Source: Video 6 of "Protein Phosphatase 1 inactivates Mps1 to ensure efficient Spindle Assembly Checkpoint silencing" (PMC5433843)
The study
The authors use cultured Drosophila S2 cells, together with in vitro assays, to ask how Mps1 is controlled during mitosis. Mps1 is an upstream kinase of the Spindle Assembly Checkpoint, the pathway that delays anaphase until chromosomes are attached to spindle microtubules.

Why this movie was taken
It follows wild-type Mps1 in living S2 cells, with no depletion or drug mentioned. The cells express mCherry-α-Tubulin (red, microtubules) and wild-type EGFP-Mps1 (green, the kinase) under the Mps1 cis-regulatory region. Spinning disk confocal microscopy; each frame is a maximum intensity projection, one every 2 min. The printed clock runs from -2 to 144 min, with 0 at nuclear envelope breakdown. Top panel: red and green merged. Bottom panel: a single channel in grey, unlabelled, probably EGFP-Mps1. No scale bar is given.

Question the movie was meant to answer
Where is Mps1 in the cell as mitosis proceeds, and does its location or amount change over time relative to the spindle?

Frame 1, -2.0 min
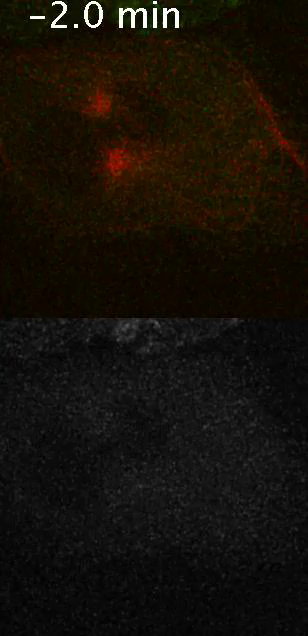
This S2 cell is in late prophase, two minutes before its nuclear envelope breaks down, and is preparing to build a spindle. mCherry-α-tubulin is concentrated in two separate asters, so the centrosomes have already parted and are nucleating microtubules, though they still lie fairly close together and no spindle joins them. Microtubules elsewhere are sparse, apart from a bundle along one side of the cell or in a neighbour.

EGFP-Mps1 is cytoplasmic and kept out of the nucleus: an area around and between the asters falls to between a fifth and two fifths of the cytoplasmic level above background, and tubulin is low there too. No kinetochore puncta or nuclear rim show, and neither aster is clearly enriched. Because this is a projection and the signal is weak, a small local pool could be missed. The envelope, still a barrier, therefore separates most of the kinase from the kinetochores.

From other work, Mps1 binds kinetochores that lack proper microtubule attachment and phosphorylates the scaffold Spc105R (KNL1). That recruits Bub proteins and promotes formation of the inhibitor that restrains APC/C-Cdc20, delaying anaphase. As attachments form, Mps1 leaves kinetochores and phosphatases such as PP1 reverse its phosphorylations; PP1 may also act on Mps1 itself, since the kinase activates by autophosphorylation.

With no drug or depletion mentioned, this cell probably serves as the reference for where wild-type Mps1 goes as chromosomes attach, and whether it then leaves.

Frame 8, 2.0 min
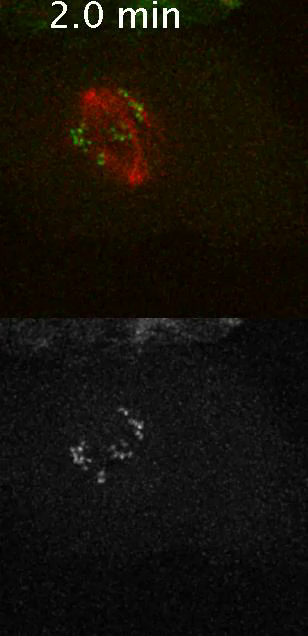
The cell has entered prometaphase, and Mps1 has loaded onto what are almost certainly unattached kinetochores, switching on local checkpoint signalling. EGFP-Mps1 goes from diffuse to discrete puncta by envelope breakdown at 0 min, while the tubulin is still two separate asters. Recruitment therefore does not wait for a spindle. The puncta, some paired like sister kinetochores, are more numerous or brighter at 2 min. No kinetochore marker is present, but their clustering in the chromosome region and absence from the poles fit. Breakdown probably gives cytoplasmic Mps1 access to the kinetochores, with mitotic kinases raising its affinity for them.

Between 0 and 2 min the centrosomes move apart and microtubules fill the space between them, forming a broad, hollow-looking bipolar spindle. Mps1-positive kinetochores remain scattered within and around it, not aligned, so most probably lack stable end-on attachment. The puncta match between panels, confirming that the grey channel is EGFP-Mps1.

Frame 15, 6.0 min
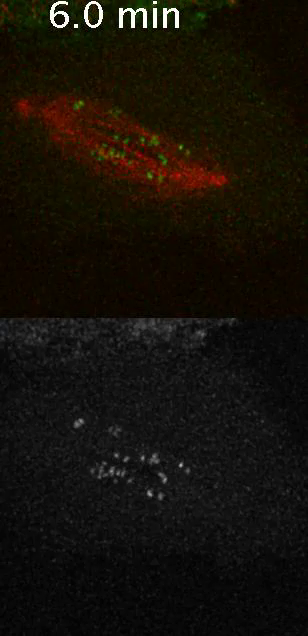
The cell is still in prometaphase: its spindle is extending and capturing chromosomes, while Mps1 stays on many kinetochores, so checkpoint signalling probably continues. The poles move steadily apart, and by 6 min their separation has roughly doubled as the broad, hollow spindle becomes long and narrow with microtubule bundles running through it. Sliding of antiparallel microtubules by kinesin-5 (Klp61F in flies) probably contributes, although a tilted spindle levelling out would exaggerate the lengthening in projection.

The Mps1-positive kinetochores, clustered partly at the spindle's edge at 2 min, now lie mostly among the microtubules in its middle. They are spread along the axis rather than aligned, and one pair sits well toward a pole, probably on a chromosome that has yet to congress. Being near microtubules is therefore not enough to remove Mps1; many contacts may still be lateral or unstable. Puncta differ in brightness, perhaps reflecting different attachment states, but there is no clear overall loss.

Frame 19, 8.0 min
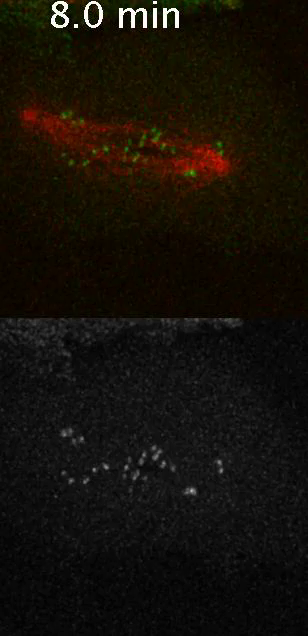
The cell remains in prometaphase, with its chromosomes moving along the spindle rather than settling at the equator, and Mps1 stays on their kinetochores. At 6 min most Mps1-positive kinetochores lay in mid-spindle. By 8 min they are strung out along nearly the whole axis, with small groups near both poles. Several still look like close sister pairs and there is no split into two opposing sets, so this is not anaphase.

Poleward excursions like these probably reflect dynein carrying laterally attached kinetochores, or sisters attached to only one pole. Two-minute sampling cannot follow individual pairs, and in projection some may lie above or below the pole. Those near the poles are as bright as the central ones, so sitting among dense microtubules still does not strip Mps1; checkpoint signalling probably continues.

Spindle elongation has stopped: the poles are about as far apart as before, while the spindle has turned slightly and its middle holds fewer microtubules than the polar regions.

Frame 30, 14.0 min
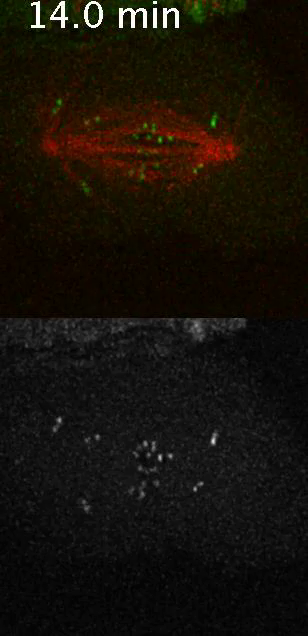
The cell is sorting its chromosomes: a central set is gathering at the equator, while a few remain near the poles and probably keep the checkpoint on. Between 8 and 10 min, the Mps1-positive kinetochores strung along the axis resolve into a mid-spindle cluster and polar outliers. At 12 min a group from beside one pole has shifted inward, consistent with congression, though pairs cannot be tracked with certainty.

The spindle broadens, shortens slightly and gains distinct microtubule bundles, likely including kinetochore fibres. By 14 min, thin bundles reach from one pole toward two outlying kinetochore groups, perhaps an early capture.

Mps1 levels are beginning to diverge. One pair outside the spindle body is now the brightest, whereas many equatorial puncta are dimmer but still present. This fits attachment-dependent loss of Mps1, with local phosphatase activity possibly contributing, but focus differences or bleaching could explain some dimming. Alignment has therefore not yet cleared Mps1, and sisters have not separated.

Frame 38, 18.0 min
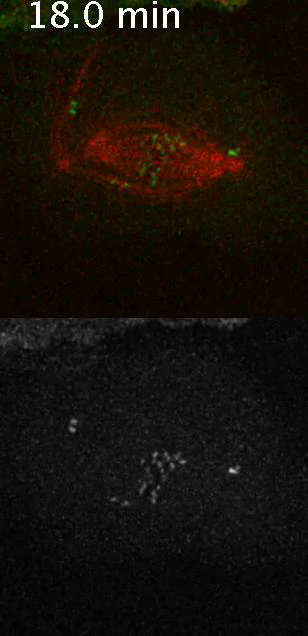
The cell is pulling most of its chromosomes into a loose metaphase-like plate, but at least two stragglers probably keep the checkpoint active. The outlying kinetochore pair near one pole's spindle flank joins or becomes indistinguishable from the equatorial group by 18 min. Another, well outside the spindle at 16 min, has probably moved inward to become the dim pair along an edge bundle, supporting the earlier suggestion of capture.

Mps1 is still visible on the equatorial kinetochores but is fainter there than on the two remaining outlier pairs. If the edge pair is the same one, it dimmed within 2 min of meeting the bundle. Unequal signals within one cell argue against bleaching alone and favour attachment-dependent loss.

One pole is also splitting: the spindle body narrows to its own focus while the centrosome lies apart, still carrying a long bundle that passes one outlier pair. Spindle microtubules there are probably focused independently of the centrosome, as known in S2 cells. Sisters have not separated.

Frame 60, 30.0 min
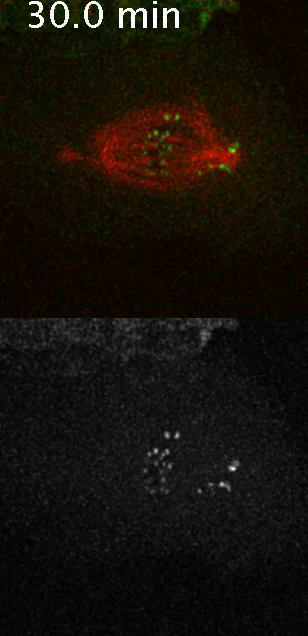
The cell is recovering one straggler while others collect near the opposite pole, so the checkpoint has reason to stay on. By 20 min the dim edge pair is no longer distinct, having probably joined the tightening plate. The pair beside the detached centrosome roughly doubles its distance from it by 24 min, moving outward along the microtubule bundle. This fits transport toward plus ends, perhaps by CENP-meta or chromokinesins. The bundle then swings inward, and by 30 min a pair, probably the same one, sits in the spindle near the equator, its sisters spaced along the spindle axis as expected for bi-orientation.

Other Mps1-positive kinetochores appear near the opposite pole from 24–26 min and multiply by 30 min; at least one pair may have left the plate, so alignment is not secure.

Mps1 remains brightest at that pole, yet persists in the plate, where many puncta flank the equator like bi-oriented sisters. Loss with attachment is therefore partial so far, and anaphase has not begun.

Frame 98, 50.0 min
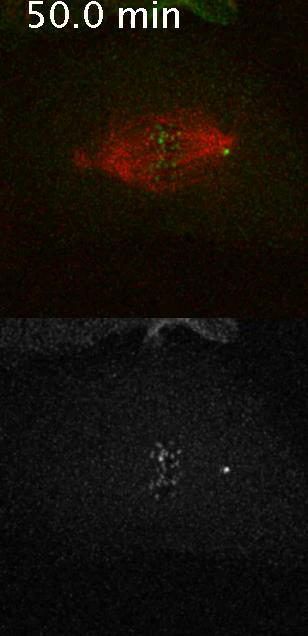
The cell has nearly completed alignment but is still held before anaphase, probably by one chromosome stuck at the pole opposite the detached centrosome. Recovery is fast and then stalls. Several Mps1-positive kinetochores flank that pole at 32 min, but by 36 min only one pair remains, with extra puncta at the plate's edges, so most of the others probably congressed. The last pair stays beside the pole through 50 min, when its sisters merge into one bright spot.

Its sisters lie close together and often across the spindle axis, suggesting little bi-oriented tension; the chromosome may be mono-oriented or lack stable attachment. In vertebrate cells, one unattached kinetochore can delay anaphase.

Plate kinetochores form two rough rows across the equator, as bi-oriented sisters would, and their Mps1 looks dimmer by 50 min but has not gone. The polar pair remains brighter despite brief dimming at 46 min, so bleaching alone cannot explain the difference. Alignment therefore appears to reduce Mps1 rather than clear it.

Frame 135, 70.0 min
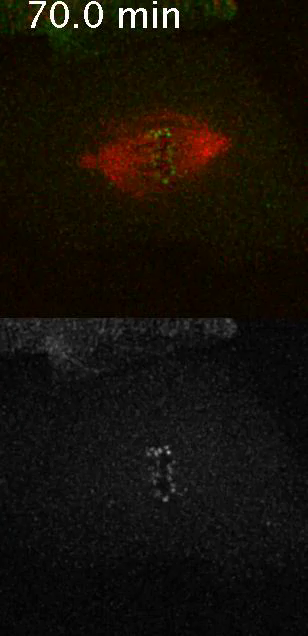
The cell still has a straggler at one pole until at least 68 min, and at 70 min that chromosome can no longer be seen, so whether the plate is complete is unclear. The chromosome held beside the pole shows two distinct Mps1-positive sisters by 56 min. They lie just outside the spindle by 60–62 min, when the outer sister becomes brighter, perhaps because it has fewer attachments. By 66 min they are more widely spaced and have slipped to the equatorial side of the pole along the spindle's flank. At 68 min both are still beside the pole, one of them dimmer, and at 70 min no Mps1 shows there.

Capture and congression within one 2 min interval, loss of Mps1 at the pole, or a move out of the imaged depth could each explain this. No arrival at the plate is seen, and the straggler had made little progress beforehand, so I would not count it as aligned.

The plate is compact, with two clear rows of kinetochores facing opposite poles. Their spacing has not grown, so sisters remain joined. Mps1 persists on them at about the same level as at 50 min, which fits a checkpoint that has not been switched off.

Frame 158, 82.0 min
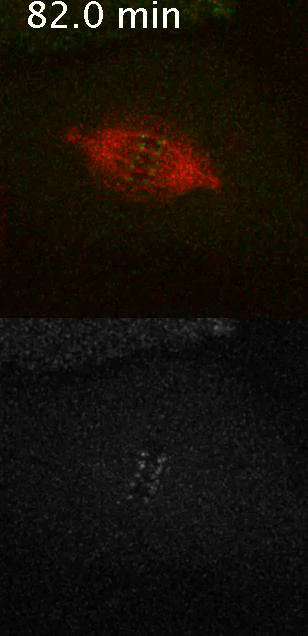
The cell reaches a full metaphase plate in this interval, and its aligned kinetochores then begin to shed Mps1. At 74 min two bright Mps1 puncta lie beside the spindle pole where the straggler had stalled, probably the same chromosome returning to view. They are gone by 76 min and no outlier reappears through 82 min. Final capture is the likely cause, although plate puncta also look brighter at 74 min, so a focus shift may have helped reveal the pair.

From 76 to 82 min, only the plate carries visible Mps1, at roughly 30–40% less per kinetochore than at 70–74 min. Cytoplasmic EGFP-Mps1 stays nearly constant, so bleaching is an unlikely cause. The plate had kept its Mps1 for tens of minutes while a straggler remained, so the timing suggests, without proving, that loss here waits for the last attachment or for the attachments to mature.

The two rows settle about a quarter farther apart than in the previous 20 min. That fits rising tension on bi-oriented sisters, though a flatter view of the plate could contribute. Centrosome separation stays about the same, so anaphase has not begun. The whole spindle rotates by about 30°, probably through astral microtubule forces at the cortex, while its plate stays intact.

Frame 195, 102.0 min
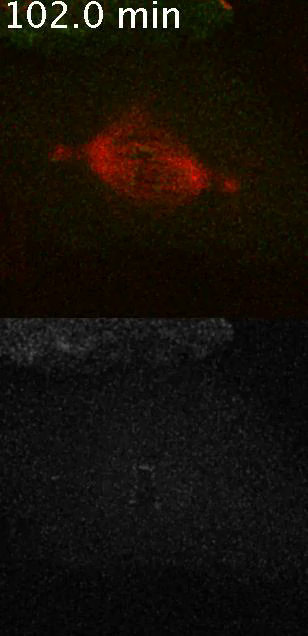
The cell is still in metaphase, and its aligned kinetochores lose most of their remaining Mps1, much of it in one step. At 84 min two crisp rows face opposite poles; by 86 min mean signal above background has fallen by more than half. It stays low through 98 min, and by 102 min both rows are barely above background. Diffuse EGFP-Mps1 in the cell's own cytoplasm hardly changes, so bleaching is an unlikely cause, although focus may contribute. Release probably follows stable attachment and dephosphorylation, perhaps by PP1. Alignment can thus end in nearly complete clearance, after a long delay.

Kinetochores at one edge of the plate hold Mps1 longest, with one still bright at 98–100 min and faint by 102 min. They may belong to a late or less stable attachment, and could be the last source of checkpoint signal. The rows open only slightly farther by 90 min and do not separate, so sisters remain joined.

A third microtubule organiser also becomes visible. A bundle projects from the spindle's flank at 84–86 min, swings toward the other pole by 88–90 min, and a small focus appears at its outer end by 92–94 min. The two main centrosomes meanwhile move outward until both lie off the spindle body, about a third farther apart and linked by thin tubulin bridges. The poles stay focused, extending the earlier sign of centrosome-independent focusing.

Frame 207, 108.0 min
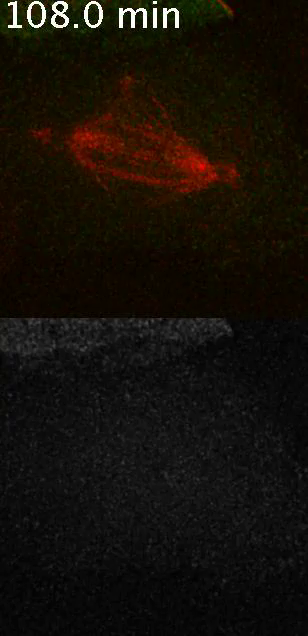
The cell has now cleared Mps1 from its kinetochores below detection, which should let checkpoint signalling decay and APC/C-Cdc20 become active. Only a few puncta remain at 104 min, at the plate edge that had held Mps1 longest, and none are visible at 106 or 108 min. Spindle bundles are sharp again at 108 min and the neighbour's diffuse Mps1 persists, so defocus or bleaching alone is unlikely to explain the loss. Residual Mps1 below background remains possible.

The spindle body lengthens modestly by 108 min and its middle opens, leaving conspicuous bundles along its edges. This could be early anaphase, after cyclin B loss, but a change in tilt could look similar. Without Mps1 or a chromosome marker, sister separation cannot be judged.

A small extra microtubule focus beside the spindle becomes clearer, with thin bundles running toward both poles. It may be a supernumerary centrosome, which is common in S2 cells, or a non-centrosomal cluster; two main poles still dominate.

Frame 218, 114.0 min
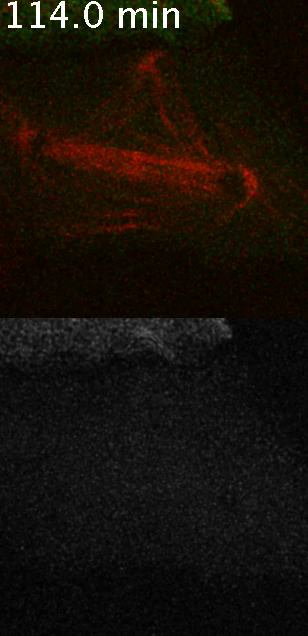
The cell has very probably entered anaphase: its poles move apart and its microtubules reorganise into a central spindle, with Mps1 still undetectable at kinetochores. Between 108 and 112 min the open, lens-shaped spindle collapses into a dense, nearly straight band of bundles, while the outermost poles separate by roughly a sixth by 114 min. This makes early anaphase the likelier reading of the 108 min lengthening. Sliding of antiparallel microtubules probably drives it once cyclin B falls.

From 112 min, tubulin-poor gaps open between the band and each polar focus, one especially clear at 114 min. These are probably separated chromosome masses excluding microtubules, as expected when kinetochore fibres have shortened, though chromatin is unlabelled. Mps1 does not visibly reload there.

The extra focus moves outward, still joined to the spindle by bundles, so it behaves like a minor third pole; whether it pulls chromosomes is unknown. New bundles appear along the opposite flank, perhaps peripheral midzone microtubules. No furrow is evident yet.

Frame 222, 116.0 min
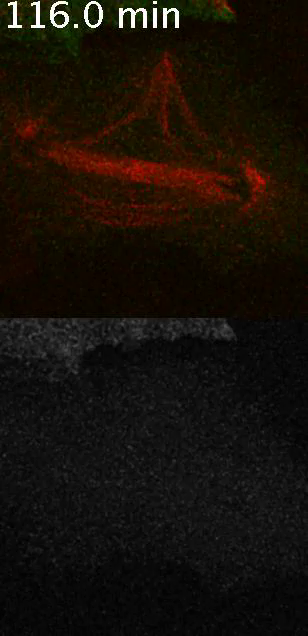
The cell continues through anaphase, consolidating its central spindle while the poles edge apart by only a few per cent. That is close to measurement error, so the fast phase of elongation may be ending. The main microtubule band narrows and becomes densest near its middle, as expected when antiparallel plus ends are bundled there. In other Drosophila cells this depends on Feo (PRC1) and the centralspindlin complex. More bundles fill in along the opposite flank, bowed and roughly parallel to the band, which supports the earlier idea of peripheral midzone microtubules.

The tubulin-poor gap beside one crescent-shaped pole persists, with the band's end forking around it, consistent with a separated chromosome mass excluding microtubules. The extra focus now gathers three distinct bundles, directed toward both halves of the spindle and its middle, so it organises microtubules without having split the main axis.

Mps1 remains undetectable at kinetochores, giving no sign that anaphase re-engages the checkpoint. No furrow is evident.

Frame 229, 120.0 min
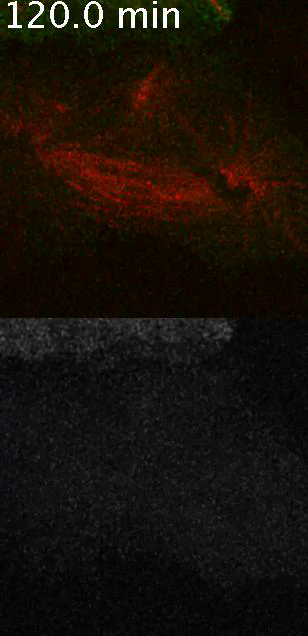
The cell is moving into late anaphase, remodelling its microtubules while its poles stay about as far apart, which supports the idea that fast elongation has ended. Between 116 and 118 min the dense band and the bowed flank bundles become one broad, lens-shaped array, and by 120 min it is a set of roughly parallel filaments. The flank bundles therefore probably belong to the same central spindle rather than a separate peripheral set, and the narrowing I described at 116 min may partly reflect viewing angle.

By 120 min the pole beside the tubulin-poor gap sends fine microtubules outward and toward the extra focus. Such astral growth is expected as Cdk1 activity falls, and in other cells it helps position the furrow. The persistent gap still fits a chromosome mass.

The extra focus loses most of its distinct bundles and shrinks to a short streak nearer the spindle, weakening its role as a third pole, though defocus may contribute.

Mps1 stays undetectable at kinetochores, and no furrow is evident.

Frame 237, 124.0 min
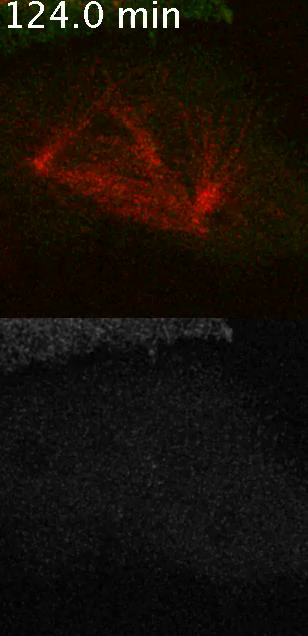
The cell is moving from late anaphase toward telophase: its poles come back toward each other and its microtubules regroup around three foci. By 122 min the extra focus sends a bundle toward one main pole. By 124 min bundles run from its region toward both halves of the spindle, making a triangular array. This reverses its apparent fading at 120 min, so defocus probably contributed then.

The poles end about a quarter closer together, with dense tubulin and, at one, a fan of astral microtubules. Asters are expected to grow as Cdk1 activity falls. Shortening is not part of anaphase elongation, but it need not mean anaphase failed: another cell of the study with the same kinase construct also elongates, forms a dense central band, then draws its poles together as its nuclei re-form. The main band becomes more diffuse than the poles, so no compact midzone is maintained.

At 122 min the tubulin-poor gap near one pole also lacks diffuse EGFP-Mps1, supporting an excluding body, most likely a chromosome mass. It is largely hidden by 124 min, when a faint EGFP-Mps1-poor area shows near the other pole. Mps1 stays undetectable at kinetochores, and no furrow is evident.

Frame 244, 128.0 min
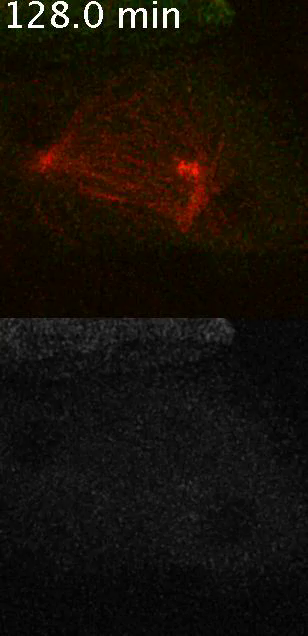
The cell is re-forming two nuclei, so it is in telophase, while it draws its extra microtubule focus into one of the main poles. By 128 min two rounded regions lack diffuse EGFP-Mps1, one on the outer side of each pole, each below half the level of the cytoplasm between them. The interphase-like nucleus excluded Mps1 in the same way before breakdown, so these are probably the two separated chromosome sets with new envelopes, which makes anaphase very likely to have occurred. No chromatin marker confirms it.

The extra focus shifts as a streak toward one pole by 126 min, and by 128 min is a compact, bright spot at the end of that pole's crescent-shaped tubulin, joined to it without a gap. This looks like pole clustering, which in other S2 cells relies on the minus-end motors Ncd (kinesin-14) and dynein, though overlap in projection could mimic a merger. The bundles to the third corner fade, fine filaments spread from the opposite pole, and the foci move slightly closer together. No dense midzone or furrow forms.

EGFP-Mps1 makes no kinetochore puncta. It is modestly raised at the compact focus, about 1.5 times the nearby cytoplasm. Earlier poles with similarly bright tubulin mostly lacked this, so a small centrosomal pool is possible.

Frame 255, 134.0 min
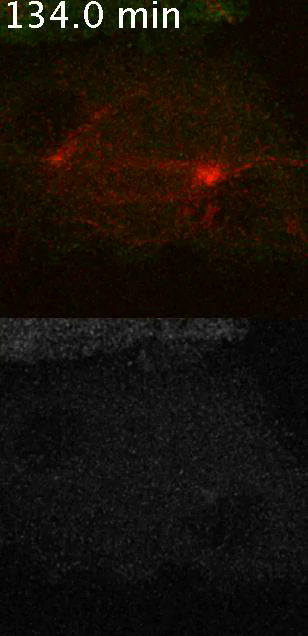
The cell is leaving mitosis, with its two probable nuclei enlarging and its spindle coming apart. Both regions that exclude diffuse EGFP-Mps1, one on the outer side of each pole, grow between 128 and 134 min and reach a similar depth, about a fifth to a quarter of the cytoplasmic level. The region near the clustered pole also excludes tubulin sharply at 132 min. Symmetrical growth beside both poles is what chromosome masses rebuilding their envelopes and importing protein should do, and would be unusual for vacuoles, which cannot be formally excluded.

The crescent of tubulin shrinks by 130 min and breaks up, leaving the compact focus as the dominant organiser. By 134 min that focus sends a long microtubule bundle outward, as expected when Cdk1 activity falls. Interpolar bundles thin and remain widely spread, and pole separation changes little.

Mps1 makes no kinetochore puncta. In human cells, Cdk1–cyclin B is needed for MPS1 to engage kinetochores and PP2A-B55 opposes it (PMC6446832), so low Cdk1 activity could explain why it stays away. A small EGFP-Mps1 excess at the compact focus persists, about twice the nearby cytoplasm at 134 min. No furrow or compact midzone is visible, so division into two cells is unconfirmed.

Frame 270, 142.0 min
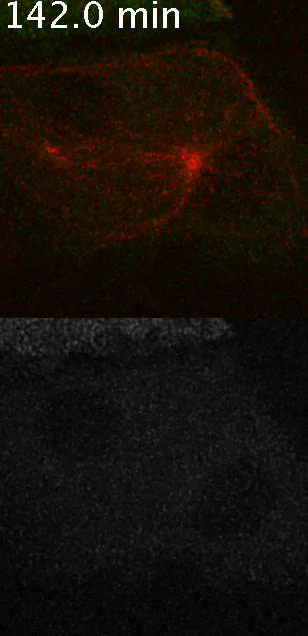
The cell is switching to an interphase-like microtubule layout, which strengthens the case that it has left mitosis. The focus at the clustered pole becomes a radial aster by 138 min. Arcs appear along the cell margin from 136 min, and by 142 min long bundles follow that margin while another bows out from the focus. Longer-lived microtubules that bend along the cortex are expected once Cdk1 activity is low. A few bundles still link the two foci, which lie slightly closer together, so there is no renewed elongation.

The two regions lacking EGFP-Mps1 persist beside their respective foci, become rounder and clearer at 136–138 min, and are of similar size. This favours re-forming nuclei that exclude Mps1 over vacuoles, although no nuclear marker confirms it.

The marginal microtubules run past the gap between these regions without indenting, and no furrow or compact midzone forms. The cell may therefore be becoming binucleate, though late cytokinesis is not excluded. Mps1 makes no kinetochore puncta.

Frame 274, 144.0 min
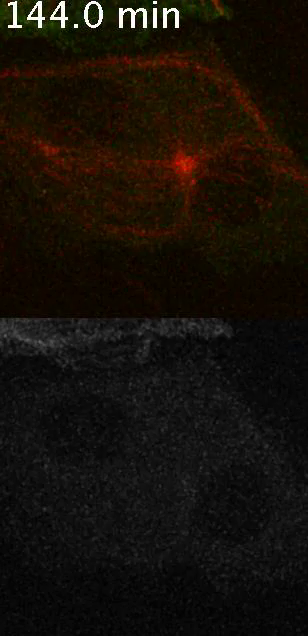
The cell continues settling into an interphase-like state, with its microtubules now wrapping around one of the probable re-forming nuclei. The focus at the clustered pole remains a compact aster, and filaments beside it arc over the adjacent region lacking EGFP-Mps1, while the marginal bundle extends further along the cortex. That region is rounder and better outlined than at 142 min, and its counterpart near the other focus persists at similar size. Both features fit nuclei excluding cytoplasmic Mps1 and microtubules, though vacuoles are not formally ruled out.

The foci lie slightly closer together, still linked by sparse filaments, and the margin between the two regions does not indent. The movie therefore ends without visible cytokinesis, and a binucleate outcome is likely. Another cell of the study with the same kinase construct also keeps two nuclei in one cell body.

Mps1 is otherwise diffuse in the cytoplasm, with a small excess at the compact focus. Across the movie, it is kept out of the nucleus, loads onto kinetochores around envelope breakdown, persists longest on late or poorly attached ones, leaves the aligned plate mainly after the last straggler disappears, and does not visibly return to kinetochores. That sequence fits attachment-dependent removal, but this movie alone cannot show whether PP1 causes it.

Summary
Mps1 gathers on kinetochores lacking stable attachment. From other work, it phosphorylates Spc105R there to start the checkpoint signal that restrains APC/C-Cdc20. In this cell, EGFP-Mps1 is cytoplasmic and excluded from the nucleus at -2 min and forms puncta, almost certainly kinetochores, by 0–2 min, before a spindle exists. The spindle turns bipolar by 2 min and lengthens until about 6 min while kinetochores scatter along it. Most chromosomes reach a loose plate by 18 min, but stragglers linger near the poles, the last visible at 74 min. Mps1 is usually brightest on these outliers and dimmer, yet persistent, on the plate. Once no straggler is visible, plate kinetochores lose it: partly at 76–84 min, sharply by 86 min, and below detection from 106 min. The spindle lengthens from 108 to 114 min, very probably in anaphase, though sister separation is never seen directly. By 128 min two Mps1-excluding regions, probably re-forming nuclei, lie beyond the poles and then grow, and interphase-like microtubules follow by 142 min. No furrow appears.

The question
The movie answers this clearly for location and partly for amount. Mps1 moves from the cytoplasm to kinetochores at envelope breakdown (-2 to 2 min), with no clear enrichment on centrosomes then. Its kinetochore level then depends on position: at 18 min outlying pairs are brighter than those in the plate. Plate signal falls by roughly 30–40% between 70–74 and 76–82 min, by more than half again at 86 min, and to near background by 102 min. It does not return to kinetochores at 120 or 144 min, although a small excess appears at one microtubule focus from 128 min. The cell's own cytoplasmic signal stays nearly constant, which argues against bleaching. However, this is one cell, without markers for kinetochores, chromatin or attachment. It fits attachment-dependent removal but does not test PP1's role or measure checkpoint activity.

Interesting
1. Aligned kinetochores keep Mps1 for about an hour, then lose most of it within roughly 12 min of the last polar pair vanishing (74 to 86 min), as sister rows move slightly farther apart; one plate edge loses it last (98–104 min). Removal may wait for attachments to mature, or a single unattached chromosome may sustain Mps1 elsewhere. I am fairly confident of the timing, not its cause, since one cell could show it by chance. Laser ablation of the last straggler, imaged with Mps1, Mad1 and an attachment marker, with and without PP1 depletion, could separate these.

2. Centrosomes sit apart from focused spindle poles (18 and 102 min). An extra microtubule focus emerges at 84–94 min, is clear by 108 min, then apparently joins a main pole by 128 min. This suggests centrosome-independent focusing and pole clustering. I am confident of detachment, moderately of clustering. Centriole and pericentriolar markers, with Ncd or dynein depletion, would test it.

3. Anaphase starts about 108–112 min after envelope breakdown, against 40–50 min from breakdown to telophase reported for S2 cells (PMC3080273), and the cell exits without a furrow by 144 min, probably becoming binucleate. Another cell of the study with the same construct also ends binucleate, so this may reflect the cell line, the construct or the imaging rather than one accident. Confidence in two nuclei is fairly high, in permanent failure of cytokinesis moderate. Histone and Feo or myosin markers, longer imaging and comparison with unimaged cells would test this and phototoxicity.

